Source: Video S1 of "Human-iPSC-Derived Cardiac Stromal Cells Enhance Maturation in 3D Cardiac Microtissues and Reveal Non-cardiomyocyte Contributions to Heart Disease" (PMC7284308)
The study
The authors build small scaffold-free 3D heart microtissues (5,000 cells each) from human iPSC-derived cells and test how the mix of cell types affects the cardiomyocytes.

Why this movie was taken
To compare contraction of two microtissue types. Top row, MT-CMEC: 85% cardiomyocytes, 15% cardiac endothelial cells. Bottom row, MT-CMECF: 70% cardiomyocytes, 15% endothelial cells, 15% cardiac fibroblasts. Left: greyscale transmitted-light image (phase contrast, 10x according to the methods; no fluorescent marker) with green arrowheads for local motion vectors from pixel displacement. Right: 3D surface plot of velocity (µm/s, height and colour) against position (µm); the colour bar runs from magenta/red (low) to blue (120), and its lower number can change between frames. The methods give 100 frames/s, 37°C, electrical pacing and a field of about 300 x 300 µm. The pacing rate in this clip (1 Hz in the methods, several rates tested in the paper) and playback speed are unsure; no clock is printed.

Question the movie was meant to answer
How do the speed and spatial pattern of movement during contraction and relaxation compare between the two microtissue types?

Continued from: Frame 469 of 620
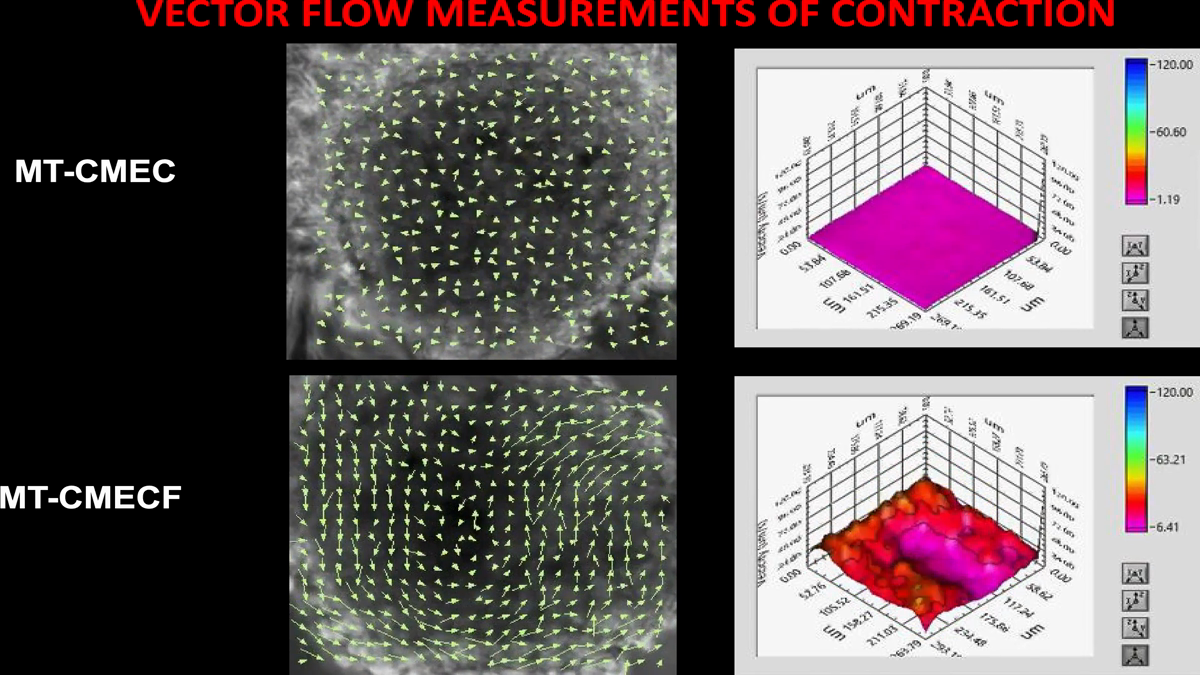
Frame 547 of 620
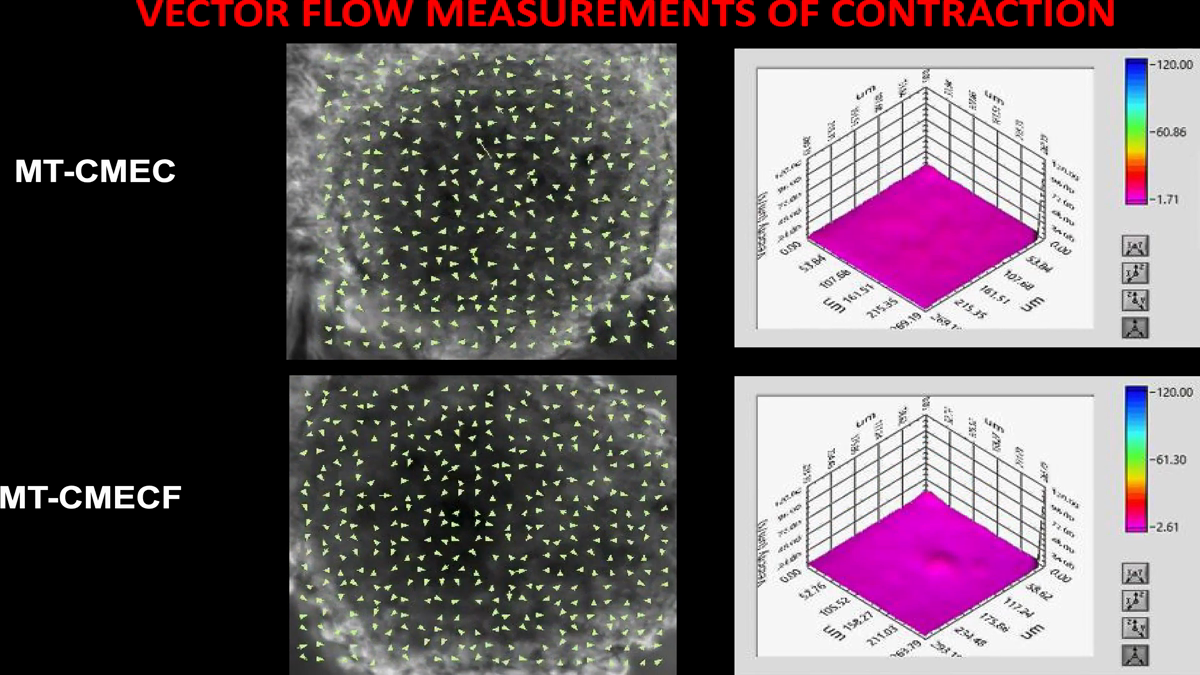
MT-CMECF completes its second re-lengthening and returns to diastole. Its speed drops quickly from about 35–40 to roughly 20 µm/s, then tails off nearly to the floor, with slight movement lasting longest at one edge. This is the expected end of damped recoil, with restoring strain spent and most crossbridges probably detached. Its vectors then stay short and unaligned, with no sign of an extra beat after relaxation. The fixed mid-field rise re-emerges as real motion dies away, again favouring a tracking artefact.

MT-CMEC also stays at rest, which is informative. It began to shorten near frame 250, so MT-CMECF's spacing of about 290 frames would have restarted it near 540, yet no coordinated motion has begun by 547. It may have missed a stimulus, or each tissue may beat at its own rate, paced or spontaneous. A large playback difference is less likely: in both tissues the plotted speeds, summed over a contraction, match the distance moved if each frame lasts roughly 5 ms. That would put MT-CMECF's beats about 1.5 s apart, slower than the 1 Hz pacing in the methods.

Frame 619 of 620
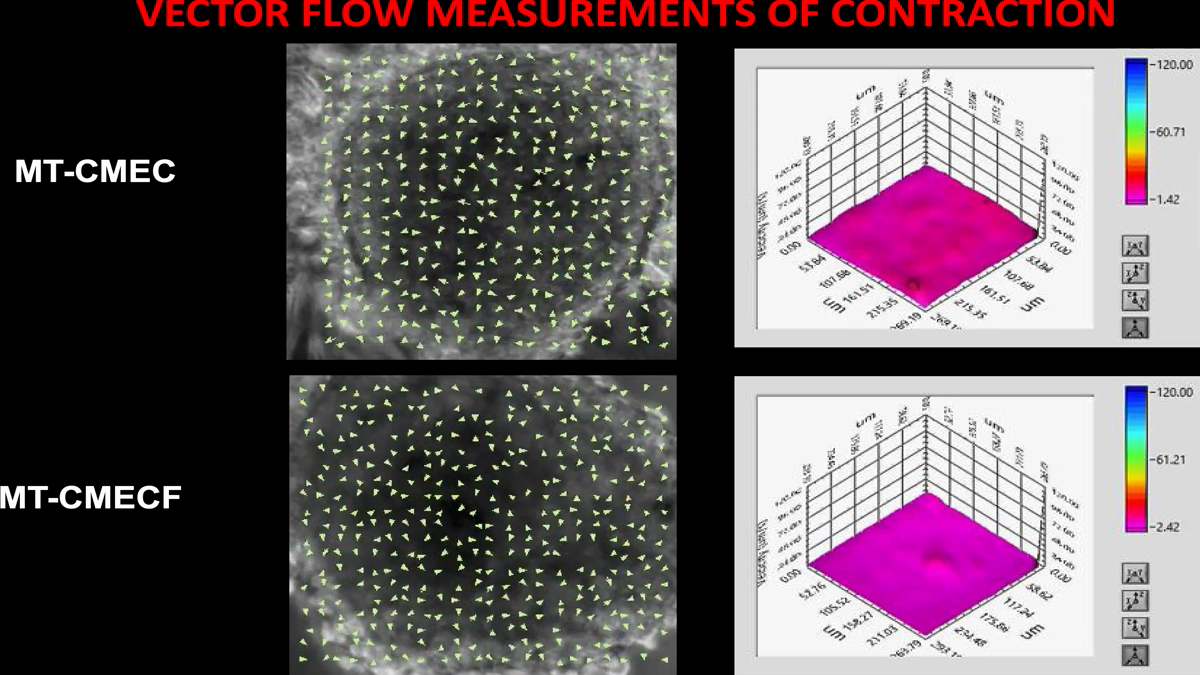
MT-CMEC shortens in a second beat and appears to hold that shortened state as the clip ends, while MT-CMECF stays in diastole. MT-CMEC's plotted rim speed rises to about 50 µm/s by frames 559–561; as in its first beat, tissue and vectors follow about ten frames later, with the flanks pointing clearly inward around a slower core by 565. Speed then falls to about 20 by 583 and nearly stops by 595–600, as crossbridge force probably comes to balance elastic load.

MT-CMEC then stays nearly still for at least a dozen frames without outward recoil, drawn in almost exactly as far as in the first beat's hold. This is therefore probably sustained tension rest cannot explain. The faint, patchy lift at the end comes at the stage when the first recoil started, so it is probably early relaxation, although the tissue itself has not yet moved outward.

This beat comes about 310 frames after the first, so a missed stimulus now looks unlikely; that spacing is only slightly longer than MT-CMECF's 290 frames. Across the observed beats, MT-CMECF moves faster and twists more, but that does not establish greater force or a fibroblast cause.

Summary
Cardiomyocytes drive each beat. Excitation should raise calcium almost together in coupled cells, so crossbridges shorten the tissue; calcium removal then lets stored elastic strain re-lengthen it. The movie shows only the resulting movement.

The clip is a still until about frame 61. MT-CMECF starts shortening by 95–97. Its periphery peaks near 100 µm/s around 103–105, slows by 133, nearly stops, and is recoiling by 155. Recoil peaks around 163–167 at about 75 µm/s along the flank and briefly 90 at the lower rim, then fades after 197. A second beat starts near 383 and repeats this sequence about 290 frames later. The tissue is resting again by 547.

MT-CMEC begins shortening near 250, with a rim reaching about 50 µm/s around a slower core. It holds, recoils at about 50 µm/s around 327, and rests by 385. Its second beat begins near 560, about 310 frames after the first, and is held from about 597 to the end. In this tissue the velocity surface runs about ten frames ahead of the image.

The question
The movie answers this partly. MT-CMECF moves faster in both phases: about 100 versus 50 µm/s in contraction, and 75–90 versus 50 in relaxation. The patterns differ too. MT-CMECF mainly circulates around a slow core with some sideways drift, turning about 2° by peak shortening. MT-CMEC turns only about 0.6°; its flanks move in by about 3% while its lower rim slides outward, and recoil reverses both.

The area in view shrinks by a similar 1–2% in both tissues. Much of MT-CMECF's extra speed therefore goes into rotation rather than greater shrinkage, although the margins are partly out of view and depth is not seen. MT-CMEC stays more than half shortened slightly longer, about 70 versus 60 frames, if playback is equal.

One tissue of each type is shown, and MT-CMEC's second relaxation is missing. The difference therefore cannot be assigned to fibroblasts, and higher projected speed does not establish greater force or better coordination.

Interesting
First, speed and shrinkage come apart: MT-CMECF moves twice as fast for about the same loss of area. Myocytes wrapped around the tissue could turn shortening into rotation, or uneven attachment could let it swivel. I am confident of the measured rotation, not its cause. Three-dimensional tracking, sarcomere staining and freeing or reorienting the tissue would separate these.

Second, MT-CMEC looks still for about 20 frames at peak shortening, but both tissues stay within about 5% of peak for about 25 frames. The visible pause is therefore weak evidence for slow calcium clearance; its slightly longer contraction is better evidence. Simultaneous calcium, voltage and displacement imaging with verified timing would test it.

Third, one MT-CMECF flank moves outward late in contraction and inward during recoil, in both beats. Stronger neighbours may displace weaker or softer tissue, but whole-tissue drift could contribute. The movement is clear, the mechanism uncertain. Subtracting rigid motion, then mapping local strain, calcium, fibroblasts and stiffness, would test it.

